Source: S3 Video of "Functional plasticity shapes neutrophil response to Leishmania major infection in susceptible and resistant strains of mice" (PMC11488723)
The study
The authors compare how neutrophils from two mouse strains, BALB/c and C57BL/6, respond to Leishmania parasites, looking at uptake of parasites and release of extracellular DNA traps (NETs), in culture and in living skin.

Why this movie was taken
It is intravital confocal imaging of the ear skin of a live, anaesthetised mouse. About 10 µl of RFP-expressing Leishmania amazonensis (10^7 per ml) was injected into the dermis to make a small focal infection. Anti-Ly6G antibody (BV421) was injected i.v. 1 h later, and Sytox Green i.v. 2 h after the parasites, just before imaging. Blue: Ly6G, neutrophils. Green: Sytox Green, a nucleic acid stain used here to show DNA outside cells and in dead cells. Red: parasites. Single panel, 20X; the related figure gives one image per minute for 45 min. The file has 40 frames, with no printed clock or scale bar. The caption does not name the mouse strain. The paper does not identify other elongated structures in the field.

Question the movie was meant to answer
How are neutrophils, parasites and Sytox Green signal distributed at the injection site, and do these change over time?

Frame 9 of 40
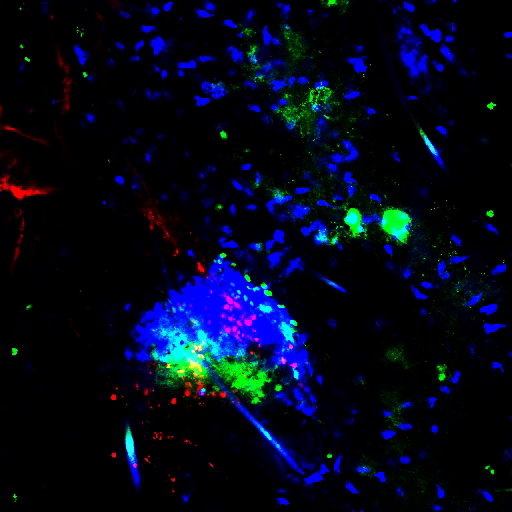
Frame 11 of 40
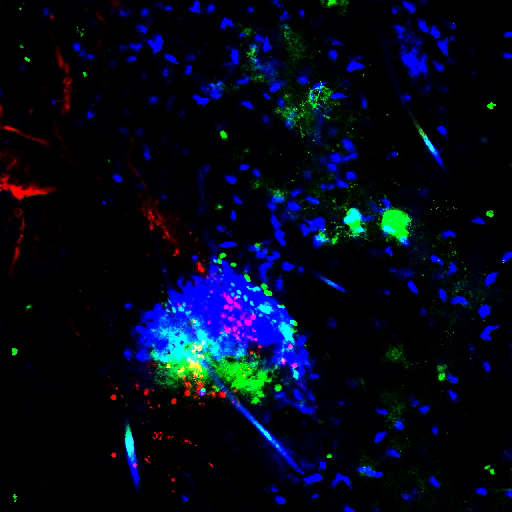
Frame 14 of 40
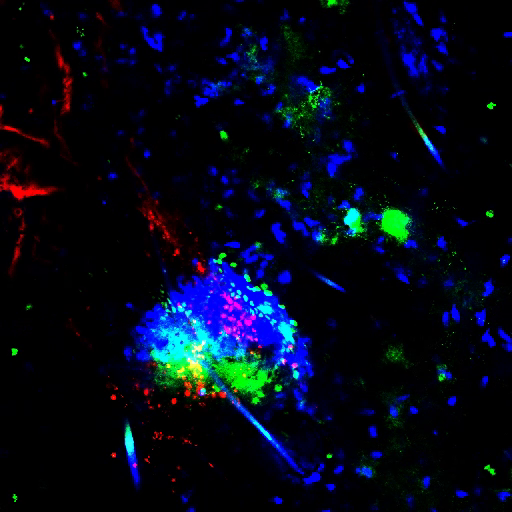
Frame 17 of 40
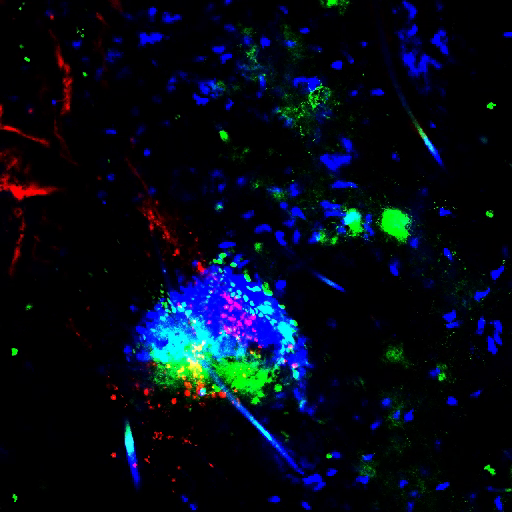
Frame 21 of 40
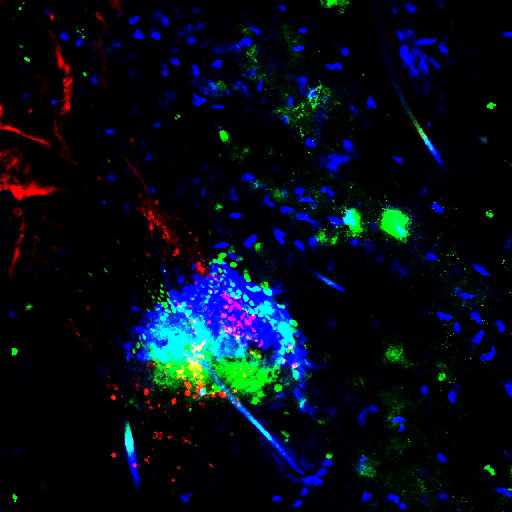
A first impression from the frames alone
An orderly, Ly6G-negative field of small nuclei becomes Sytox-positive outward from the cluster. Seen: from about frames 11-12, small, evenly spaced, similarly oriented Sytox spots appear beside the cluster edge. The field then extends outward to the end, through focal changes. Neutrophils here lie irregularly and carry Ly6G, so the regular spacing does not suit them. Inference: these are probably nuclei of an ordered tissue such as follicular or epidermal epithelium. Resident cells may be losing membrane integrity in sequence as bystander damage from the neutrophil mass. Dye diffusing outward over cells killed earlier by the injection is the main alternative.

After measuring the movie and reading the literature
Ly6G-free nuclei stain outward beside neutrophil swarm
In one movie of infected mouse ear skin, 26 small stationary spots beside a neutrophil swarm, 20 of them without the neutrophil marker beforehand, take up a dead-cell dye in outward order, but the movie cannot show whether the cells died then or were already dead and reached late by the dye.

At the ear injection site a dense neutrophil mass is present from frame 1, with Sytox largely confined to two cores. Whether the spots that later appear on its upper-left flank are dying epithelium cannot be tested here: there is no cell marker, depth series, early dye loading, saline or neutrophil-depleted control. The movie supports a narrower statement.

Outside the Ly6G edge on that flank, none of 26 spots is Sytox-positive at frame 9, 8 are by frame 20 and all by frame 35. Later ones lie farther out (rho 0.55 for all 26, 0.74 for the 23 in the fan). They stay in place and share an orientation. Twenty of 26 lack Ly6G before they light up; 6 do not. One spot on the hair line is a focus effect and 3 others are doubtful, but the field's mean does not follow the red fibres as whole-frame blue and green do. Even spacing, apparent to the eye, fails or passes depending on detection, so I do not claim it.

Stationary cells that mostly never carried Ly6G are most simply resident skin cells, plausibly epithelium near a hair, since a hair-like line runs between two small-spot bands. That is inference.

The timing belongs to a wider pattern. Sytox onset moves outward over most of the cluster, and Ly6G-positive and negative zones at the same distance from the core turn on at similar times. Other sectors and the second band do not all show outward order. An i.v. dye slowly entering a poorly perfused wound could produce this over cells already killed by the injection. On the other side, dead cells elsewhere had nearly plateaued by about frame 9, and each spot stains about as fast as several discrete isolated cells. I put late dye access slightly ahead; bystander killing by neutrophils is untested.

It repeats in 0 of 1 comparable movies: S2's flank spots overlie Ly6G from the start and fade.

The paper shows the end state: S13B is this field, from a BALB/c mouse, with the Ly6G-poor spots visible but undiscussed. Total Sytox/Ly6G area climbs from 0.15 to 0.95 by my thresholds, which are not the paper's; its overlap rule and upper cut-off, if applied as intended, should exclude most of this field. Tissue damage around swarms is already known (PMC7372224). What remains new is one ordered onset in one ear.

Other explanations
(1) Focus drift revealing an already stained layer, about 10%. For: red fibres brighten (41 to about 120, then 177 at frame 40), frames 39-40 are a clear focus change, and 1 of 26 spots follows the fibres closely (r 0.88), with 3 more beyond |r| 0.37. Against: the mean of the spots does not follow (-0.11) while whole-frame green and blue do (-0.89, -0.92), so the same measure detects focus changes in these frames; 22 of 26 spots are within |r| 0.37; few downward steps (3%).
(2) Unlabelled or Ly6G-shedding neutrophils, about 20% for the field as a whole. For: it abuts the swarm, antibody was given once, 6 of 26 spots had blue before onset and 10 of 26 late. Against: 20 of 26 without blue before onset, fixed, shared orientation.
(3) Dead parasites that lost RFP, below 5%: roughly 5-7 µm (inferred scale) is large for a promastigote nucleus, and red is sparse in this field.
(4) Autofluorescence or bleed, below 3%: hair shafts are bright in blue and already visible in frame 1, whereas the spots rise from zero.

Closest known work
Nearest: PMC7372224 (opened, passages): zebrafish wound swarms with propidium iodide; necrotic tissue triggers swarming, and dense clusters are said to disrupt tissue. Same: dye-positive dead tissue with a swarm. Left as new: an outward order of nuclear-dye onset among 26 mostly Ly6G-free spots beside a swarm in mouse skin; not found in the passages read, and its cause is untested. PMC8298094 (opened, passages): pioneer neutrophils release chromatin, with PI-positive debris nearby and mention of secondary tissue damage; the DNA followed is from neutrophils. PMC7660907 (opened, passages): neutrophils coalesce at tissue damage at sand fly bite sites; supports injury as a cause, no nuclear-dye field. PMC5033459 (opened, passages): sheets of epidermal nuclei in vivo, distorted under ischaemic holding; supports the anatomical reading only. PMC8302578 (opened): no relevant passage. PMC8698493 (not opened, abstract): NETs can damage tissue. PMC3280984 and PMC10777075 seen in search only.

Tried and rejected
Lateral drift: below 1 px, rejected. Focus drift: mean does not follow red fibres, but 1 of 26 spots clearly does and 3 more exceed |r| 0.37. Regularity: two tests, inconsistent, not claimed. Outward order in every sector or band: fails. Rise time: field spots faster than the pooled remote set (median 9 v 15 frames, p=5e-7), but that pool mixes hazy signals with discrete cells, so not decisive. Linear v diffusive front: r 0.67 v 0.62, no discrimination. A check stopped with an error at the red-fibre test (empty window); corrected in a check. My first draft said no blue before onset; per-spot counting shows 6 of 26 with it.

